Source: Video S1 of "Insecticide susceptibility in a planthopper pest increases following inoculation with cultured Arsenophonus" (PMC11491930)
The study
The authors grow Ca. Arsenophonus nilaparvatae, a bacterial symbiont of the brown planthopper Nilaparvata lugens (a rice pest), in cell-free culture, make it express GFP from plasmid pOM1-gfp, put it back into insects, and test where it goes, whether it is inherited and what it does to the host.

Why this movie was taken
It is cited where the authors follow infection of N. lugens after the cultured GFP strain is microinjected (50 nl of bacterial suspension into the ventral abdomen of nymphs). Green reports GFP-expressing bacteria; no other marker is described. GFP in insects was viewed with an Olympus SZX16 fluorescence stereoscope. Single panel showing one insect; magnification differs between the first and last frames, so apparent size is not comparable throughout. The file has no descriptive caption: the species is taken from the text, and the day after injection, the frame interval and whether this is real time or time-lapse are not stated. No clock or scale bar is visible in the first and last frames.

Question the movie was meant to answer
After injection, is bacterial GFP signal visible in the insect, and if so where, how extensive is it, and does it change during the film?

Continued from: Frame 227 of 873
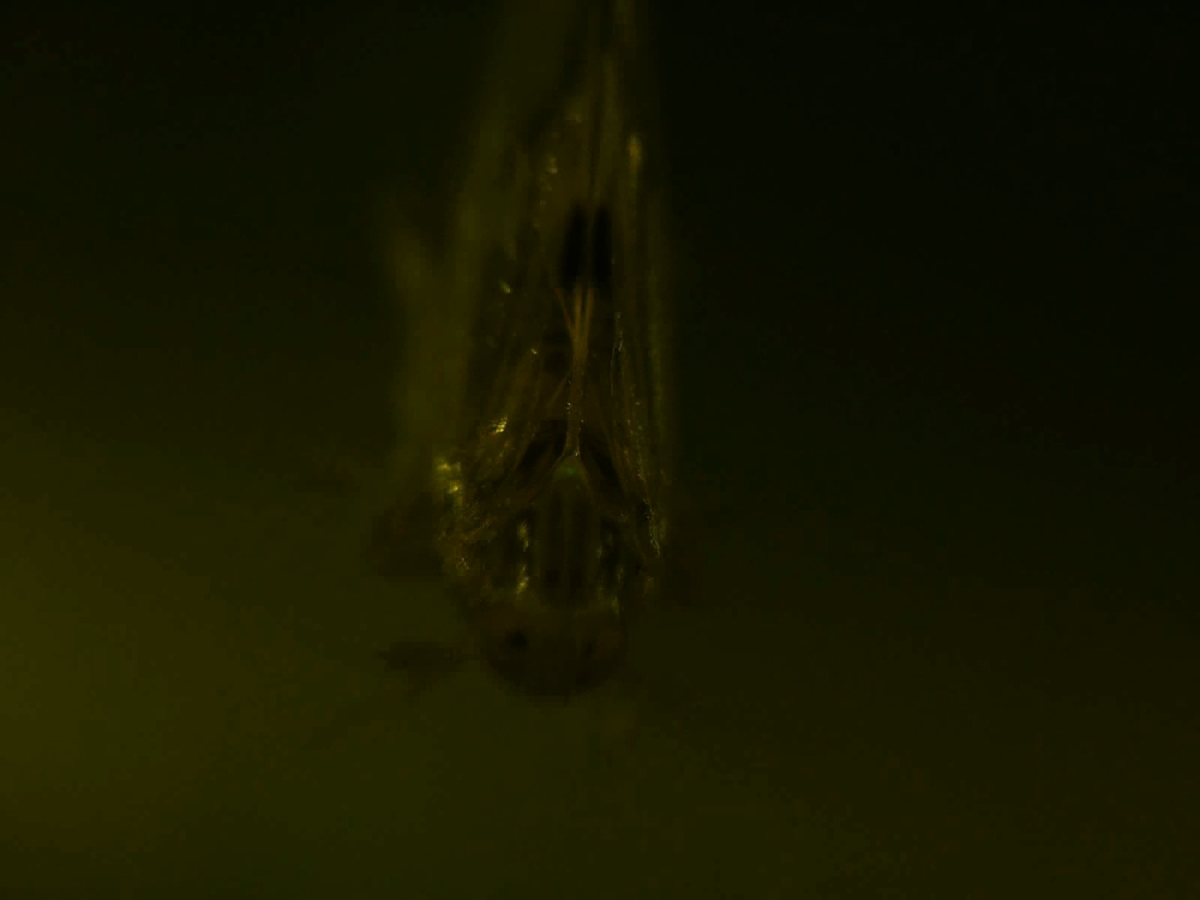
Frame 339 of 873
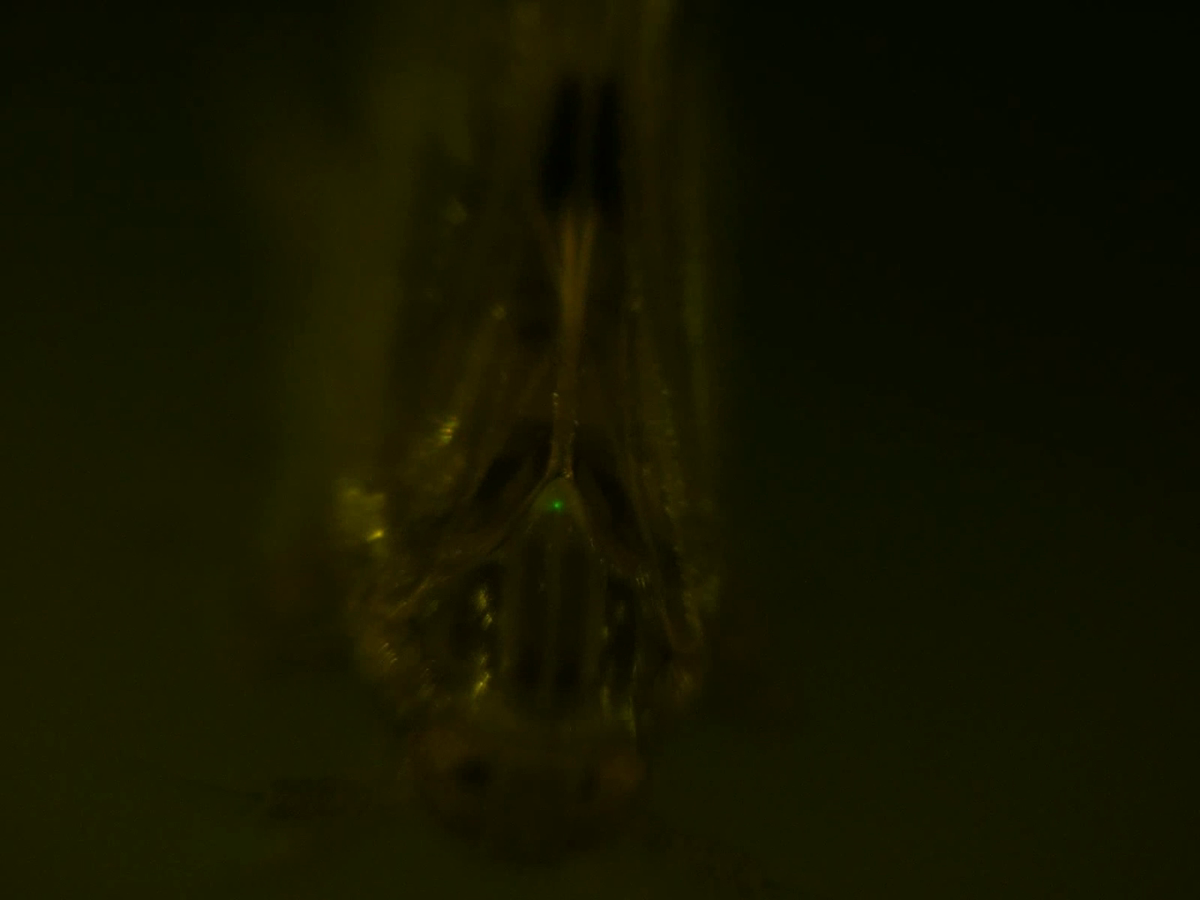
The labelled bacteria show no spread, growth or loss here: their GFP-like signal stays as one focus at the scutellum tip. Even at this low magnification the focus still rocks faintly along the body axis about every 10 frames while sharp wing points hold still, so the internal beat continues. With wings, head and both antennae sharp, the view gives a good surface check, and none carries a second distinct focus. Rows of pale dots follow the forewing veins at fixed positions; these are more likely the bristle-bearing granules that planthopper veins carry than bacteria within them.

The focus first regains some brightness at constant magnification, as wings and head are brought into focus, and then becomes a bright point as magnification rises late in the interval. By the end it is about as bright and as wide as it was at the same magnification in frames 35 to 147. The bacteria have therefore neither gathered nor made noticeably more GFP in between. Because focus and magnification explain the change, it says little about depth. The beat is the better clue, and it places the source inside the insect, though natural fluorescence of an internal tissue is not excluded.

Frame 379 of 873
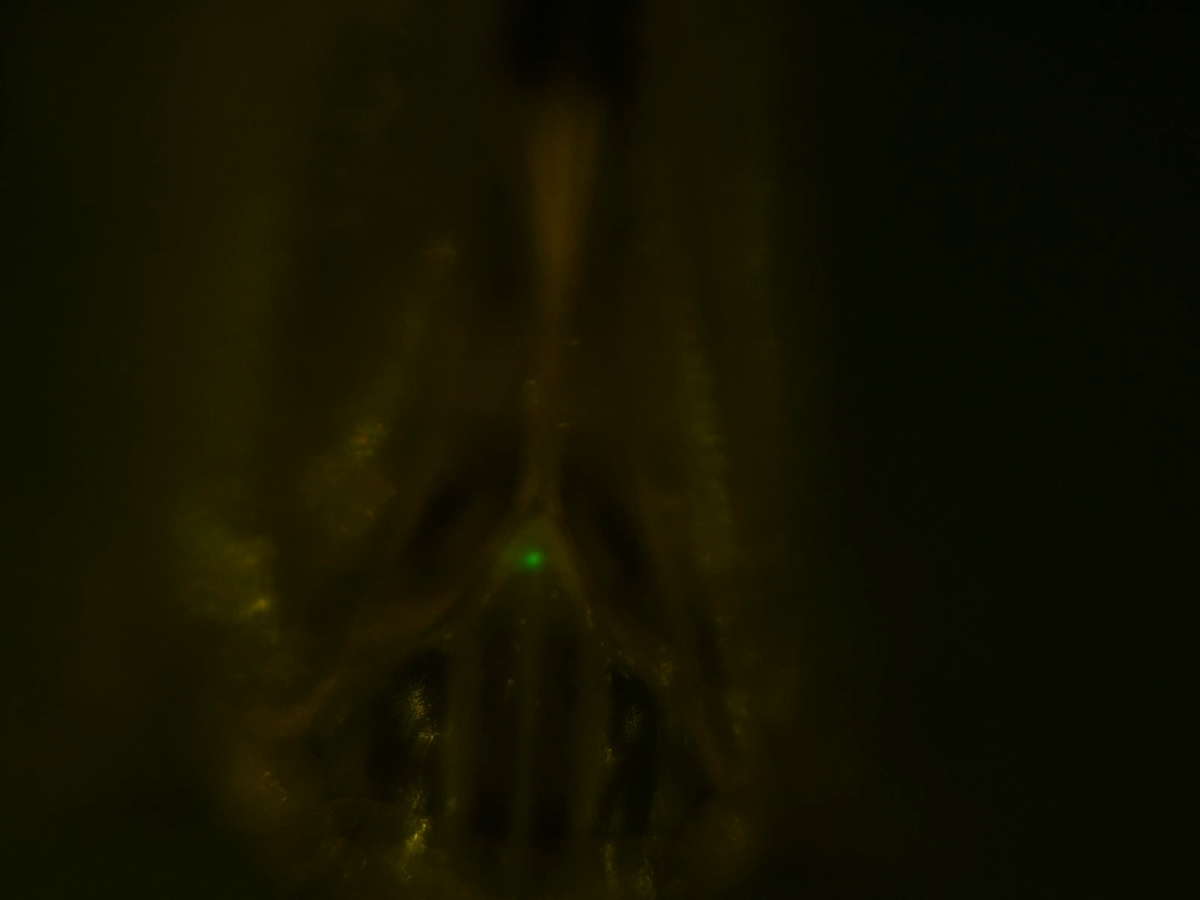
The labelled bacteria still show no spread or growth: the GFP-like spot enlarges only in step with the scutellum and wing bases as magnification rises, keeping its mean place just inside the scutellar tip.

The closer view says more about where the signal arises. When the thoracic surface sharpens, with fine points resolved on the scutellum and along its margins, the spot stays a soft core with a halo, stronger on one side, that fades into the tip. A surface glint should look crisp there and share the other glints' emission. Light scattering up through thin cuticle fits better and agrees with a source that beats against the cuticle. It probably comes from bacteria in the tissue or hemolymph space beneath, although natural fluorescence there could do the same.

The pale thoracic ridges, probably less pigmented than the dark bands between them, carry no comparable focus. This gives no support to a bright infection extending forward beneath them, though thick muscle could hide a weaker one.

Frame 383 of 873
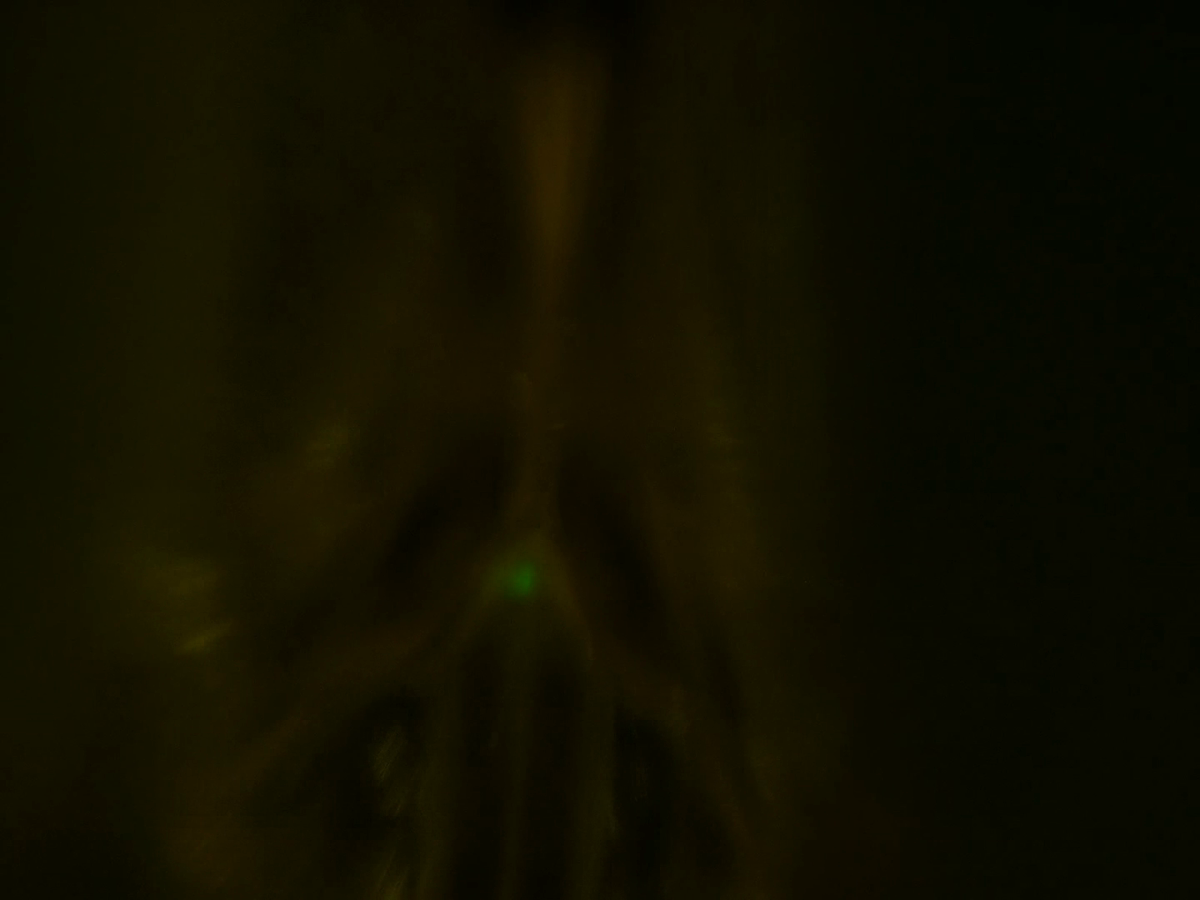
The labelled bacteria show no real change in this short interval: their GFP-like signal stays just inside the scutellar tip, on or near the midline, with no second focus. The compact core dims and broadens into a soft patch just as the fine points on the thoracic cuticle smear and disappear. Magnification and focus are therefore shifting, and the patch should not be read as bacteria dispersing into the hemolymph or losing GFP.

The fainter glow around the core is lopsided, reaching further to one side of the scutellar tip both before and during the blur. Sparser bacteria may extend sideways from a dense cluster, but light from a single deposit could also scatter unevenly through cuticle and tissue of varying thickness. The blurred view cannot separate these, and it adds nothing on whether the bacteria are inside cells. The thorax and wing bases are too soft here to score for weak infection.

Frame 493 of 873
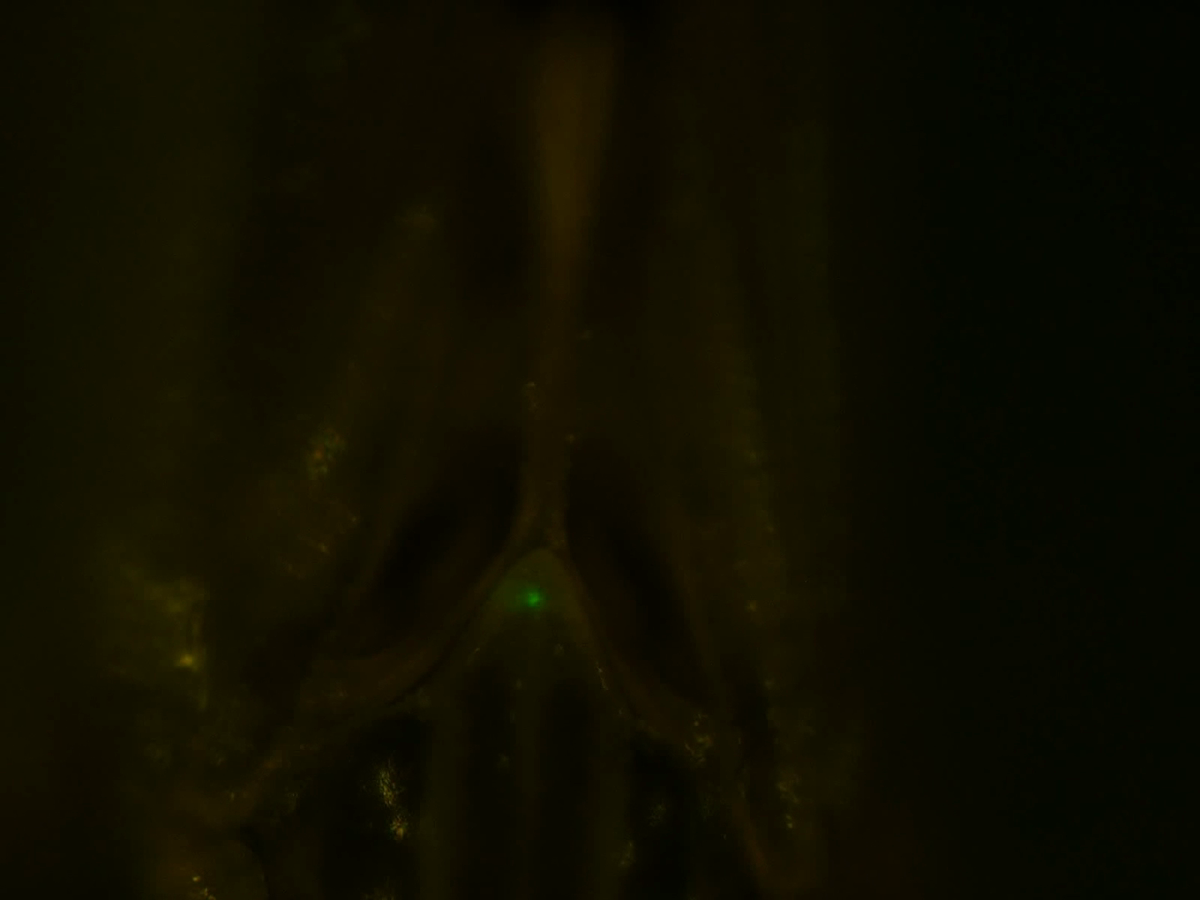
The beat beneath the scutellum is now plain: the labelled bacteria's GFP-like focus swings along the body axis about every 10 frames, through about a sixth of its own width, and brightens slightly on the headward swing. It hardly moves sideways. The scutellar border and points on the wings and thorax barely share the rhythm, so a contracting or pulsed tissue inside the thorax is carrying the source. The dorsal vessel or a wing-circulation pump would fit, but muscle or another pulsing organ is not excluded.

The bacteria show no detectable spread or growth. The focus contracts from a soft patch to a bright point as the scutellar margins and wing bases sharpen, with a brief softening midway, so this slower change is refocusing rather than bacteria gathering or making more GFP.

The lopsided glow weakens as focus improves but does not vanish: with the border sharp, GFP-like light still reaches further to one side. That leaves either a sparser fringe of bacteria there or uneven scattering from one compact source. The sharper thoracic ridges and wing bases reveal no second comparable focus, so detectable signal is confined to this pocket; deeper infection remains untested.

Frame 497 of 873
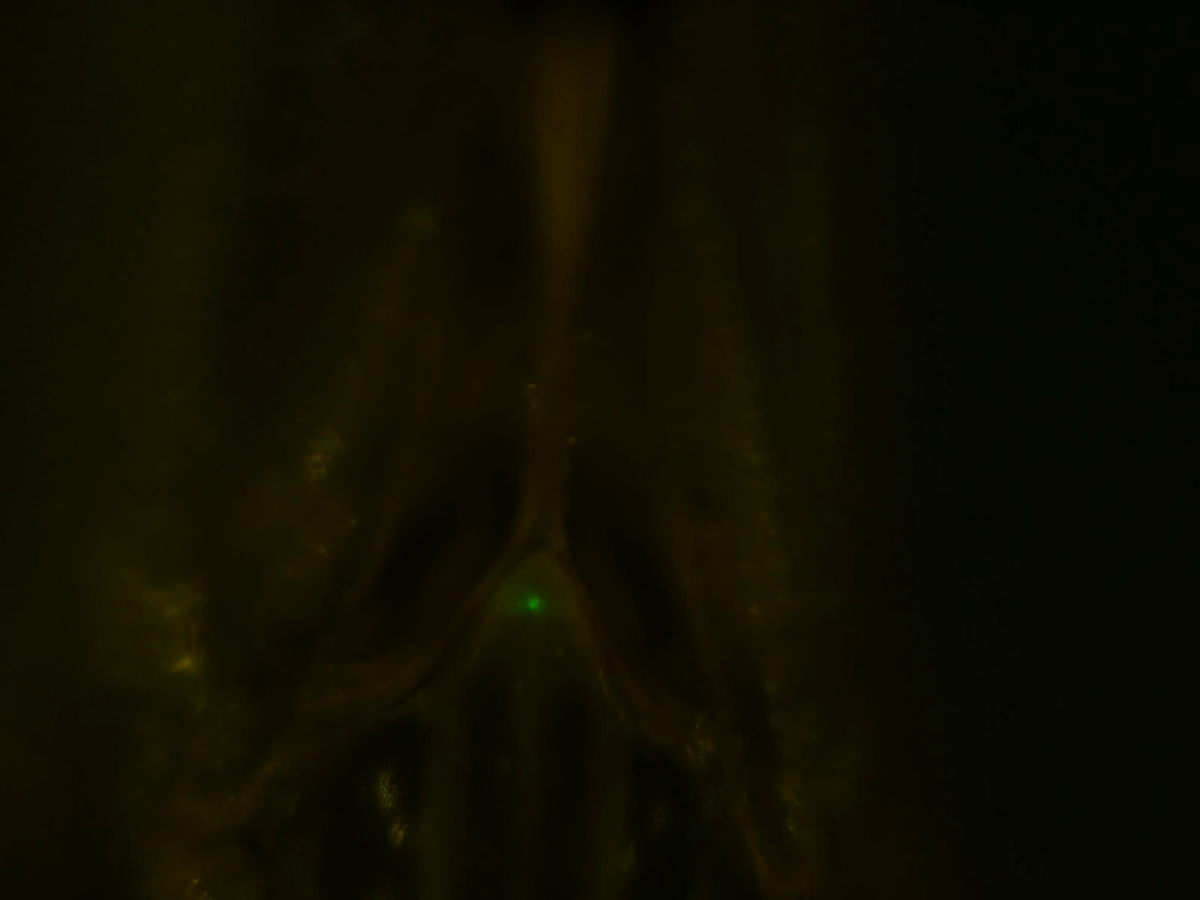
The labelled bacteria show no spread or growth in this very short interval: their GFP-like signal stays one compact focus just inside the scutellar tip, at about the same brightness. The scutellar margin drifts slightly, but the focus moves nearly twice as far, toward the head. That extra step is part of the same beat, so the source is moving within the insect.

Fine points on the thoracic cuticle and along the scutellar margins soften while the focus remains small and round. This weakly suggests a source at a different level from those surface points, though a bright point also stays visible through mild defocus better than faint texture does. Movement against the cuticle is stronger evidence that the source lies beneath it. Neither separates bacteria from natural fluorescence of an internal tissue, or shows whether the bacteria are inside cells.

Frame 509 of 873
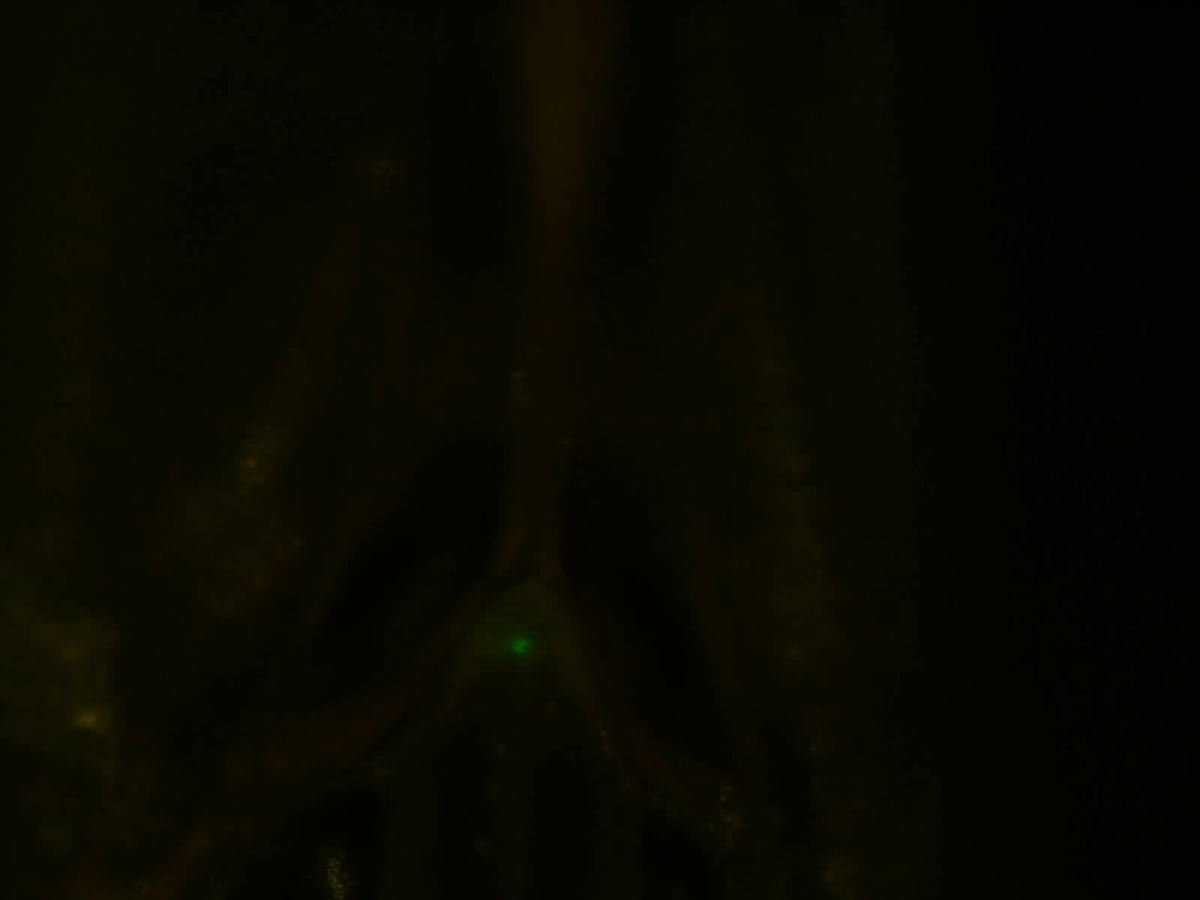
The labelled bacteria show no detectable spread, growth or loss: their GFP-like signal remains a single focus just inside the scutellar tip. The spot smears and then tightens again while the wing-base glints also streak and recover, so this is a magnification and focus change, not bacteria dispersing and regrouping. Its distance from the tip grows in proportion to the scutellum, as expected of a source fixed within the insect.

The focus dims, but so does the surrounding cuticle, which carries no GFP. Bacterial death or bleaching of GFP would not darken both so abruptly, so lower overall light at higher magnification explains it better. The dimmer cuticle leaves the focus standing out, with a faint glow still around it. That fits a compact bacterial deposit whose light scatters in the thin tip, though a bright autofluorescent patch would stand out too. Weak infection in the thorax or wing bases is now harder to see, so their darkness here adds little.

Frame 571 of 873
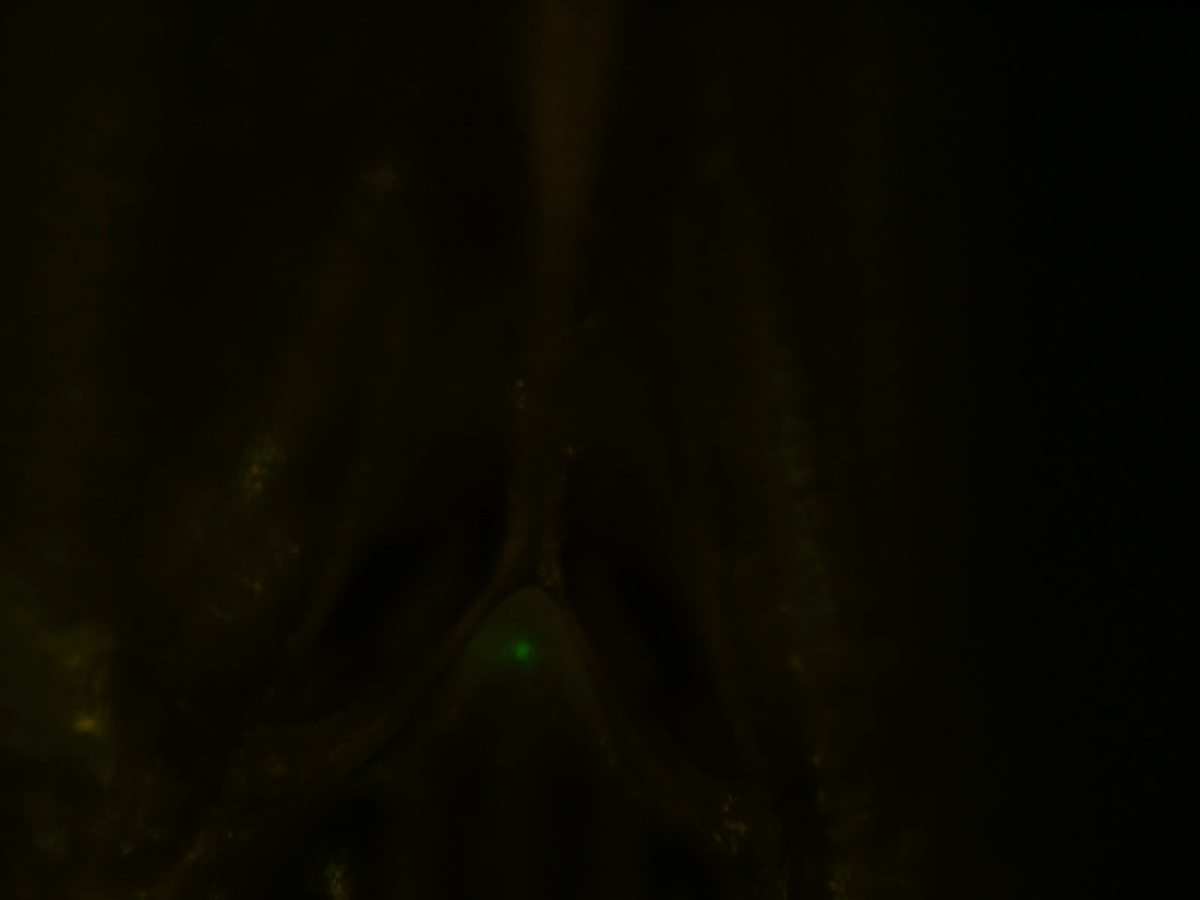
The tissue under the scutellar tip goes on beating. The labelled bacteria's GFP-like focus swings along the body axis about every 10 frames, through about a fifth of its width, while the scutellar border and wing points hardly move in step. Between beats it keeps the same mean place and nearly constant brightness, so there is no detectable spread, growth or loss. The focal level shifts gradually: the scutellar tip and inner forewing edges sharpen while points further forward soften. The focus stays compact throughout, so its sharpness does not fix its depth.

The clearer tip also shows that the weaker GFP-like glow does not fill it. The glow reaches from the focus toward one side, fading by the border there without entering the adjoining wing edge; the rest of the tip emits like other pale cuticle. This places the signal in or beneath the scutellum and not in the wings. Sparser bacteria beside a dense cluster could produce the one-sided glow, and so could uneven scattering. Natural fluorescence of an internal tissue is still possible.

